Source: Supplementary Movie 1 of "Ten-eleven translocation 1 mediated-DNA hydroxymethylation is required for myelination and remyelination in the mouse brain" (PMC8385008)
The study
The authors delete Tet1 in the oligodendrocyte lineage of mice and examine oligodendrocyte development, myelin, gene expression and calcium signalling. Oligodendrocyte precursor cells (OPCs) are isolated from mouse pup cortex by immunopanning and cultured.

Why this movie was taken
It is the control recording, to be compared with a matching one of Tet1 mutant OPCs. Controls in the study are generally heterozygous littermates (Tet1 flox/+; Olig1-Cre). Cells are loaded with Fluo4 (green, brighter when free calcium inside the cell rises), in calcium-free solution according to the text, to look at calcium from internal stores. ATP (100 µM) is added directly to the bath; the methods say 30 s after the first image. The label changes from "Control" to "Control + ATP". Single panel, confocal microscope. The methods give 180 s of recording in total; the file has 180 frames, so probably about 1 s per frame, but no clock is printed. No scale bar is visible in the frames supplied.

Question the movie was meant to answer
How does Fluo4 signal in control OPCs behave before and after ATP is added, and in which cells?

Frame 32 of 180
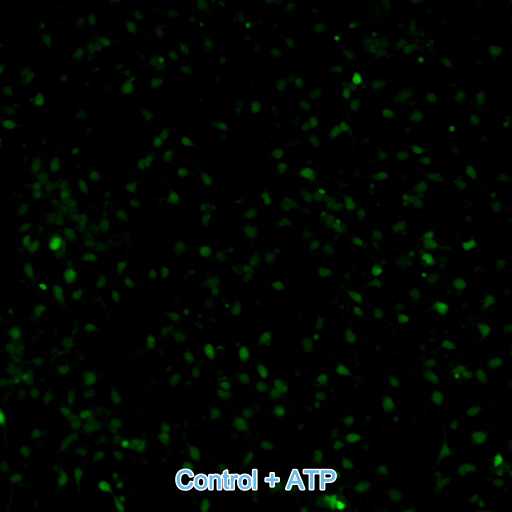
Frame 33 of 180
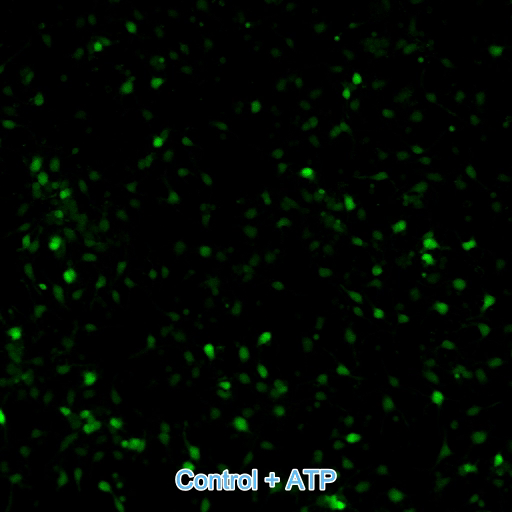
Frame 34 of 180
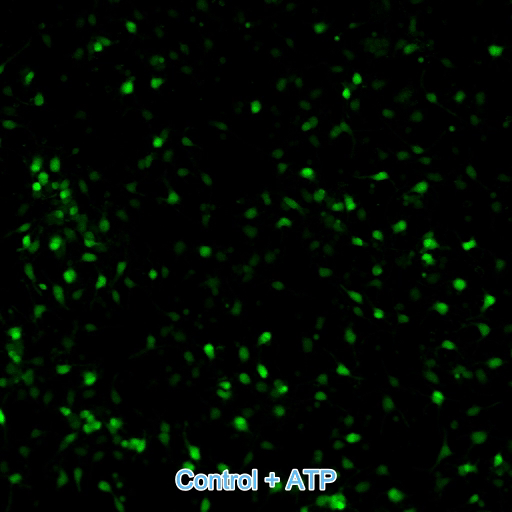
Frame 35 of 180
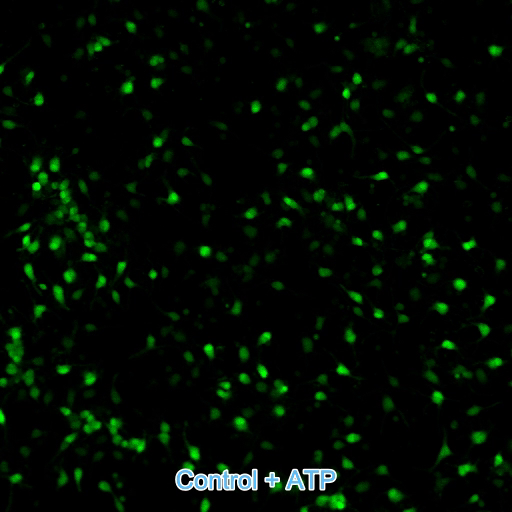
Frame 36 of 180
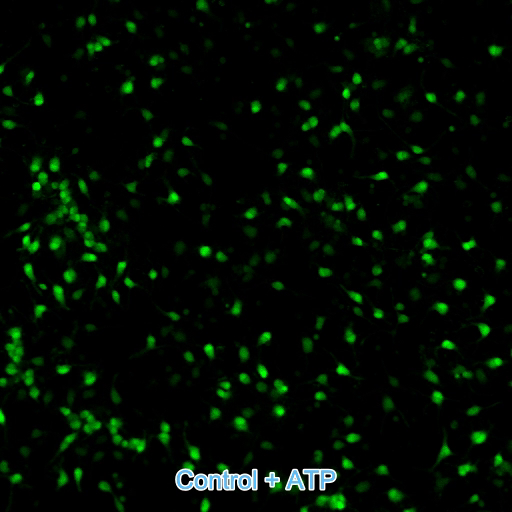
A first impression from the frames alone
Calcium rises in thin processes about one frame before the cell body. At frame 33 some processes light up while their bodies are near rest, and the bodies follow at frame 34. My summary counted 34 of 81 process-body pairs with the process leading by more than half a frame, and one with the process lagging. A high membrane-to-volume ratio would let IP3 build up sooner in a process (established principle). P2Y receptors or sensitive release sites concentrated in processes would be a more specific explanation (inference). The background says nothing about where in an OPC the response starts.

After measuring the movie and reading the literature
Calcium often rises first in thin processes
After ATP, in 21 of 41 measurable control cells (of 203 bodies in one movie) calcium in an attached thin process rose more than half a frame (about 0.5 s if frames are 1 s) before the cell body; in 4 the body was first and 16 showed no clear order.

In the control movie, 21 of 41 measurable OPCs brighten in an attached process more than half a frame before the body after ATP; four do the reverse and 16 show no clear order. These 41 are a minority of 203 segmented bodies, so nothing is claimed for the rest.

The tests that would settle the cause could not be run: fast line scans, local ATP, a volume dye, a nuclear marker and receptor block. Video frame types were also unavailable. The order is seen; the mechanism is not.

In the best example, the lower of two cells on the right, the process is at plateau by frame 33 while the body has moved only from 71 to 77; the body reaches 204 at frame 36. Over 50 strict pairs the median lead is 0.51 frame, with 25 leads and five lags. The process-facing third of the body precedes the far third in 32 of 50, and the outer half of the process precedes the inner half in 22 of 42. This resembles a short inward wave, although blur could add to both gradients.

Several measurements speak against a general rule. Loose pairing gave 19 lags of 100, and its earliest bodies showed six leads and seven lags. Strict pairing was chosen after seeing this. Lags rise to 13 of 50 at 80% of the rise. Decay shows no order. Shuffled pairs give about 27 leads and 16 lags, so only the rarity of lags and the close timing match are informative.

Dimness alone gave no leads in simulation, and matched halo was balanced, 19 against 17 of 153. Threefold dye compression reproduces the median lead but predicts a process decay nine frames late, which is not seen. Nuclear lag remains open. Scan direction and position do not matter.

The Tet1 mutant movie offers six pairs, four leading, none lagging, p=0.06; one may be a registration error. It neither confirms nor compares.

More membrane per volume, or dense receptors or release sites, could explain the lead; both are inference. The paper's Fig. 9 and text measure whole-cell responses. The nearest paper opened reports store release in OPC processes with caffeine, without timing; astrocytes show the same order. The classic OPC wave paper was unavailable. I rate this a real but modest new case of a known kind.

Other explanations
1. Dim pixels, rounding: about 5%. Body traces rescaled to process brightness with noise and clipping gave 0 of 50 leads or lags >0.5. Matched-brightness body halo gave 19 leads, 17 lags of 153, median -0.03; that is the scatter of the method, against 25 leads and 5 lags of 50. Inter-frame compression leakage was not tested directly; leads at process times from 31.9 to 40.6 make a single coded frame unlikely.
2. Dye saturation with synchronous calcium: about 7% as sole cause. A threefold compression reproduces the median lead (0.51; 26 of 50 >0.5). Against: it predicts process half-decay 9 frames later (49 pairs beyond one frame), observed 16 vs 15; and a body near 25% at process half-rise (derived), whereas 12 of 25 leading pairs are below 10%. But over all pairs the body median is 29%, so it could explain the weaker ones.
3. Nuclear lag in the body core: about 20% as contributor; not tested.
4. Blur: process light in the near body third, or body halo in the proximal process half, could create part of both gradients; no control was run for either. About 15% as contributor.
5. Wrong cell assigned: explains some pairs and probably some lags, possibly the 7-frame lead at (417, 402); it could also inflate leads for late bodies.
6. ATP front or raster: about 3%; lead 0.49 above and 0.53 below the body, rho with y 0.10 and x 0.07, neither significant.
7. Movement: excluded in movie 1.

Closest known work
NEAREST OPENED: PMC5968115: cultured OPCs in zero calcium given caffeine; rapid strong response in soma and processes, local release events in processes; cites Haak 2001 that IP3R2 can initiate waves. Same: store release in OPC processes. Differs: caffeine, and no process-to-body timing in the passages read. What remains: the process-first order after bath ATP in a subset of mouse OPCs.
PMC10278990 (opened): mouse astrocytes in vivo, calcium rises first in distal processes and moves to the soma. Same order, other glial cell and stimulus.
PMC10709653 (opened): in vivo OPC calcium mostly in process microdomains, somatic events rare; no ATP.
PMC9007940 (opened): human OPC receptor-driven oscillations per cell; no process timing in passages read.
PMC13318057 (opened): OPC model with ATP via P2X7 and short travelling waves; no process-first test in passages read.
PMC3201978 (opened): astrocyte kinetics; no process-first order in passages read.
Abstract only: PMC11089000, PMC5052029.
NOT READ: PMC6762718 (Haak 2001; not in the open collection), the likeliest place for a prior report. My memory that agonist waves in this lineage start in processes is a lead only.

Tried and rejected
Loose pairing (39 leads, 19 lags of 100) replaced by strict pairing, chosen after seeing the lags, so the strict set is not an independent test. Rise speed: process 1.65, body 1.46 frames, p=0.09, no difference. Decay order: none in lead pairs (7 vs 6). Field-wide ATP front: not significant. Genotype comparison dropped (6 pairs). No physical speed given: no scale bar. Tenfold compression overshoots (46 of 50 leads).

